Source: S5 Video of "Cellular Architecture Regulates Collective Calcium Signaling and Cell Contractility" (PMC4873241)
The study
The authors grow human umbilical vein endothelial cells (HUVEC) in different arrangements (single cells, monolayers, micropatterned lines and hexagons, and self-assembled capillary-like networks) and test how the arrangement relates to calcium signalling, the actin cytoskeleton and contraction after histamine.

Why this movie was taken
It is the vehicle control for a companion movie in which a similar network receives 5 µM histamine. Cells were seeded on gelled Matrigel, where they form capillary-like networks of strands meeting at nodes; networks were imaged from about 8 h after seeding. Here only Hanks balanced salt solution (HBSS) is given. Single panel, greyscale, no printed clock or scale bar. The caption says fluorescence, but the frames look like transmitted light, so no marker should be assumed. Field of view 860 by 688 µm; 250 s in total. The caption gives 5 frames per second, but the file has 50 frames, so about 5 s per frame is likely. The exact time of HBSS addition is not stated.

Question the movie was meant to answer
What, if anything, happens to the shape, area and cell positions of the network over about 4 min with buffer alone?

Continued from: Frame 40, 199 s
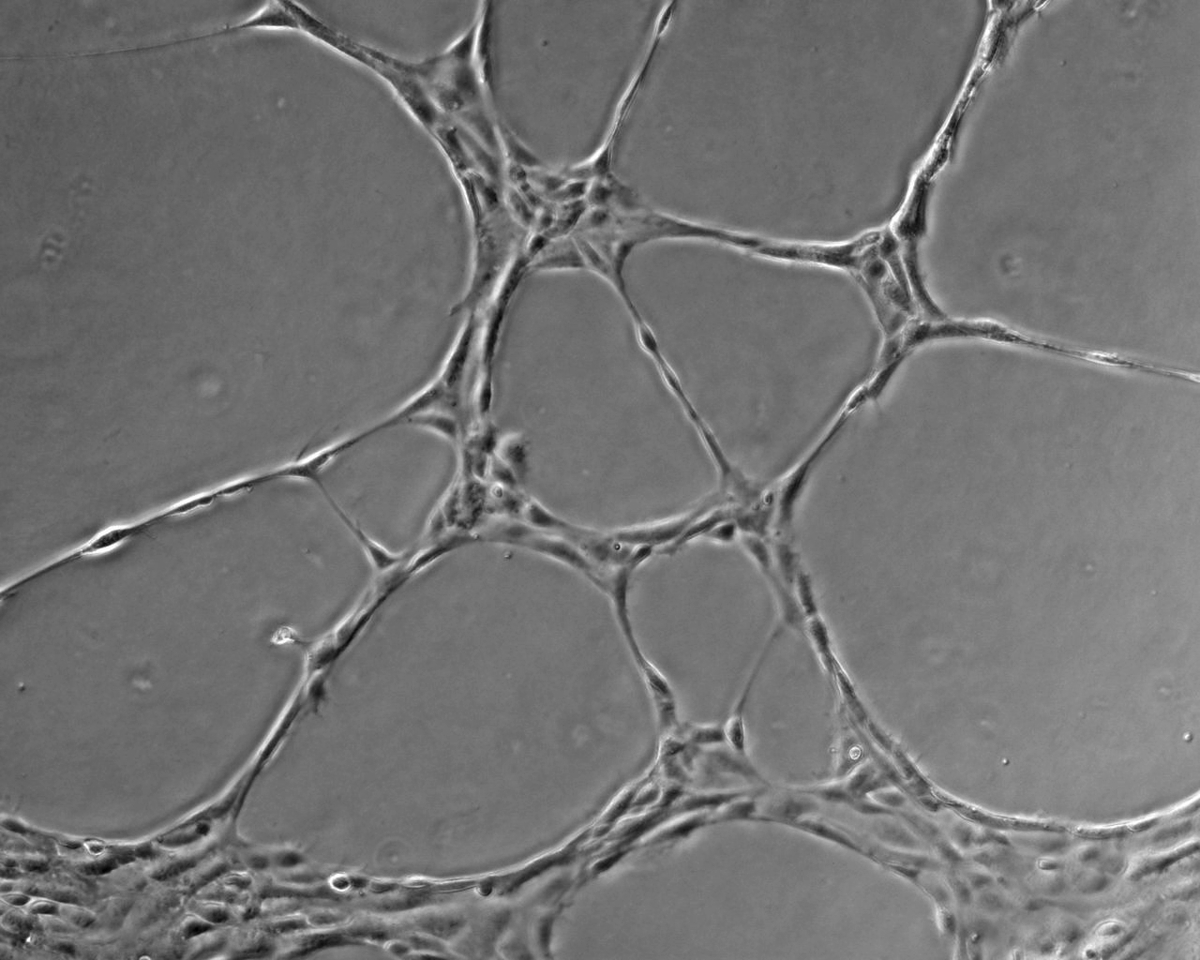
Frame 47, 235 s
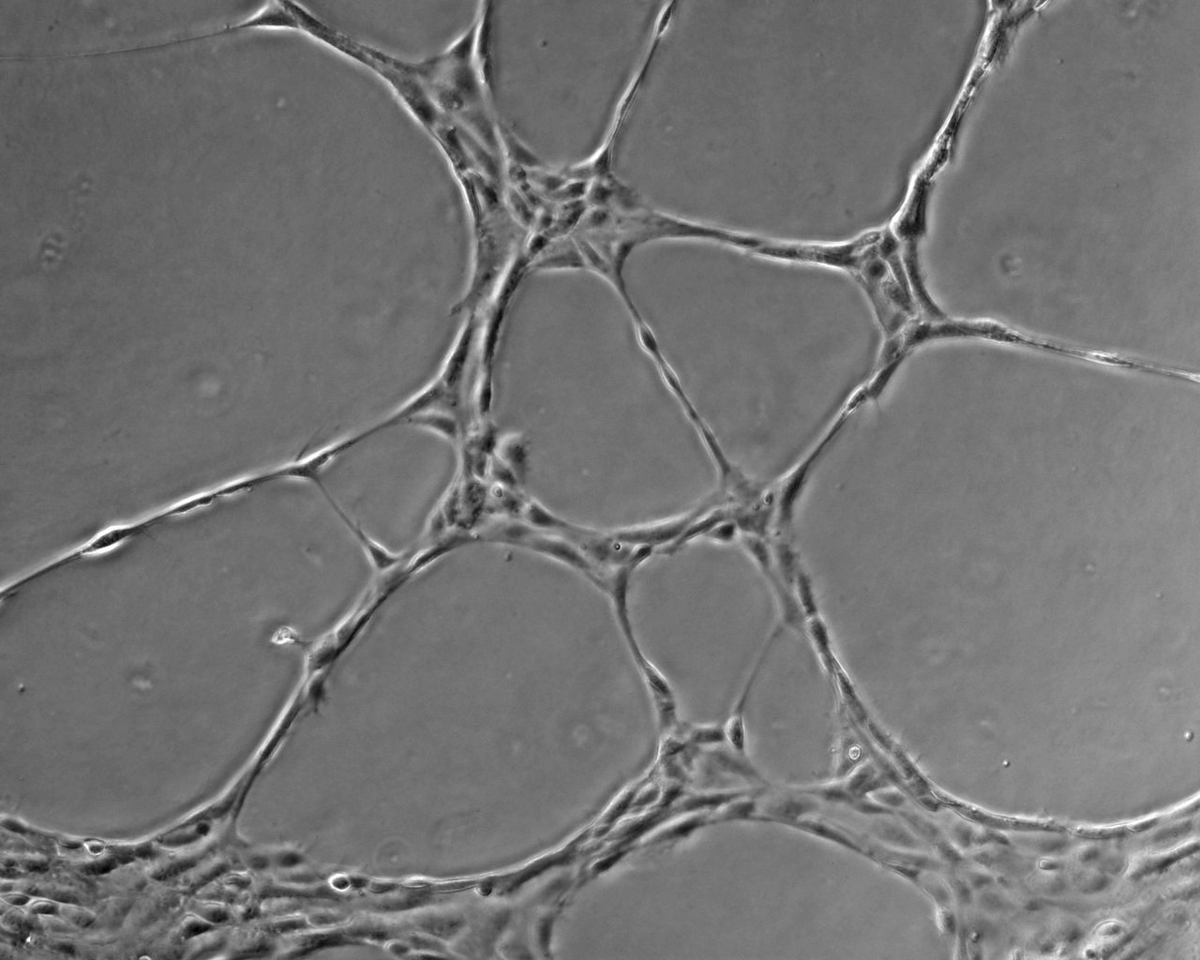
The network as a whole is still at mechanical rest close to four minutes, with no general contraction, relaxation or cell rearrangement. The slender cord descending from the arched cord to the lower cell band is informative because it is slightly kinked near its lower cell body. A rise in its tension would probably straighten it, unless gel adhesions hold the bend in place, yet the kink persists and the large gel opening beside it keeps its area.

Over the whole series so far, the nodes have moved by about half a micrometre or less, most of it shared with the gel, so baseline actomyosin tension does not reshape the main cords over this time. Only the cell sheet above the lowest opening has moved measurably, at roughly 0.3 µm per minute and about 1.2 µm in all, which gives a baseline rate of local remodelling. If HBSS arrived before the recording, buffer alone also failed to trigger contraction, so a clear, network-wide movement in the histamine movie would be hard to blame on drift. Calcium changes without shortening, and remodelling over tens of minutes, remain untested.

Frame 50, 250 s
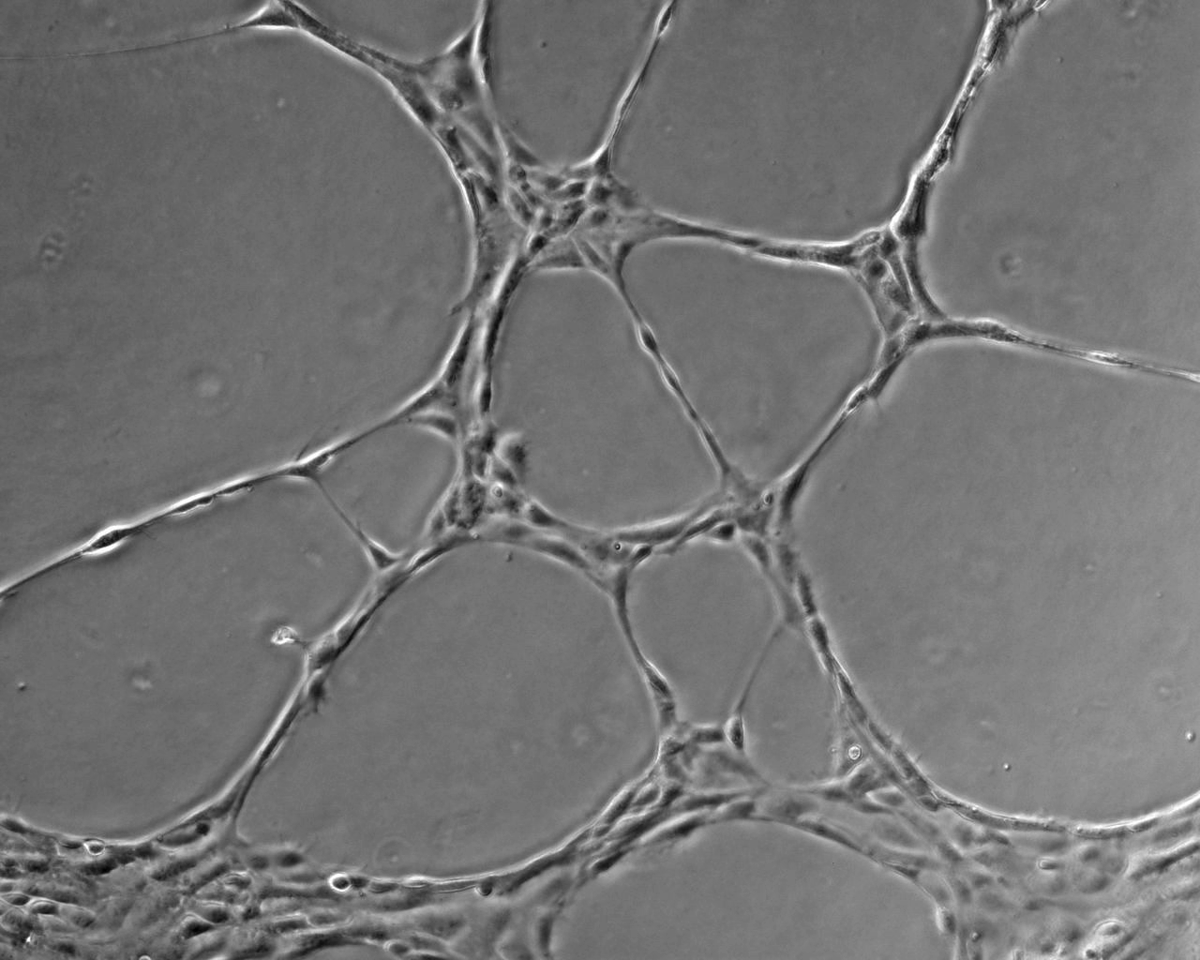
The network ends the recording at mechanical rest, with no cell visibly shortening, letting go or moving along its cord in these last 15 s. The multicellular cord curving round the right-hand gel opening keeps its arc and the fine spikes on its gel-facing edge. The thin cell sheet between this cord and the lowest opening looks still over 15 s, but it has not been static: its rim has retreated about 1.3 µm from the lowest opening since the start, and the small rounded body on it has shifted by nearly 1 µm. The cells there are therefore still remodelling slowly, probably under their own tension, although gel creep or migration could do the same.

Over 250 s, the roughly 170 µm central bridge has changed length by only about 0.5%, and that change is a slight lengthening. That is probably because junctions and gel anchorage balance the actomyosin pull, although quiet cells on a gel that has stopped yielding would look the same. Only releasing the tension, for example by cutting a strand or blocking myosin, would separate these. As a control, the movie shows that the network's shape is a stable baseline over four minutes, but its test of buffer addition still depends on when the HBSS went in.

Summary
HUVECs on Matrigel form a connected network: strands, some apparently one cell wide, and thicker cords meet at crowded nodes. In such networks, actomyosin pull is known to pass through cell-cell junctions and gel adhesions. Straight bridges and cords bowed around open gel suggest tension from 0 s. Through 56, 128 and 199 s to 250 s, nodes move by about half a micrometre, most of it shared with the gel, and the roughly 170 µm central bridge lengthens by only about 0.5%. No cell visibly rounds up, detaches or swaps position, and no transient contraction is evident. The exception is the cell sheet bordering the lowest gel opening. Its rim retreats steadily from the opening at roughly 0.3 µm per minute, about 1.3 µm in all, which is probably slow baseline remodelling of the kind that widens holes in other Matrigel cultures [PMC6834294]. Elsewhere, pull is probably balanced by junctions, anchorage and the gel's resistance, although quiet cells on a gel that has stopped yielding would look the same. Loose specks wander up to about 12 µm, each on its own path, as expected of diffusion, so they are not evidence of flow. Calcium, actin and myosin activity cannot be read from these images.

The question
In this recording, network shape, area and cell positions stay nearly constant over 250 s. Complete gel openings keep their area to within 1%, and the lowest opening, cut by the field edge, widens by about 1%. Typical displacement is about 0.4 µm, nearly all of it whole-field drift. The companion histamine movie makes this control stronger than a similar network would, because it shows the same network and starts within seconds of where this one ends. There, early in the movie, cell outlines and shading change abruptly between two frames. After that step cells move a further 6 µm typically and over 10 µm in places, against 0.4 µm here, so drift cannot explain that response. Whether adding HBSS has no effect is answered only in part. At the abrupt step in the histamine movie, what appear to be two loose specks jump together by more than 100 µm as the shading reverses, as expected of fluid being added. Nothing like this happens here. The HBSS was therefore probably added before the first frame, or too gently to leave a trace, and an immediate response to it could have been missed. One network over four minutes cannot exclude slower remodelling or variation between networks.

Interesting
1. The cell sheet beside the lowest opening creeps while the nodes stay put. It may be less well anchored, or it may join a contracting region outside the field. The movement is clear, its cause only a guess. Beads in the gel would show whether gel and cells move together, and blebbistatin would test whether myosin drives it.

2. A very fine thread runs about 180 µm from the uppermost left node across bare gel to the edge of the field and persists throughout. It could be a long cell process or matrix aligned by traction, which might guide new strands. Its presence is clear, its identity uncertain. Membrane and F-actin labels, with laminin or collagen IV staining, would separate these.

3. Short spikes on gel-facing cord edges, notably below the triangular node, show no clear growth or retraction. They could be retraction fibres or adhesive tethers resisting cord movement. I am moderately sure of their stability, unsure of their function. Faster, high-magnification actin and paxillin imaging, then laser-cutting spikes while tracking the cord and gel beads, would test this.

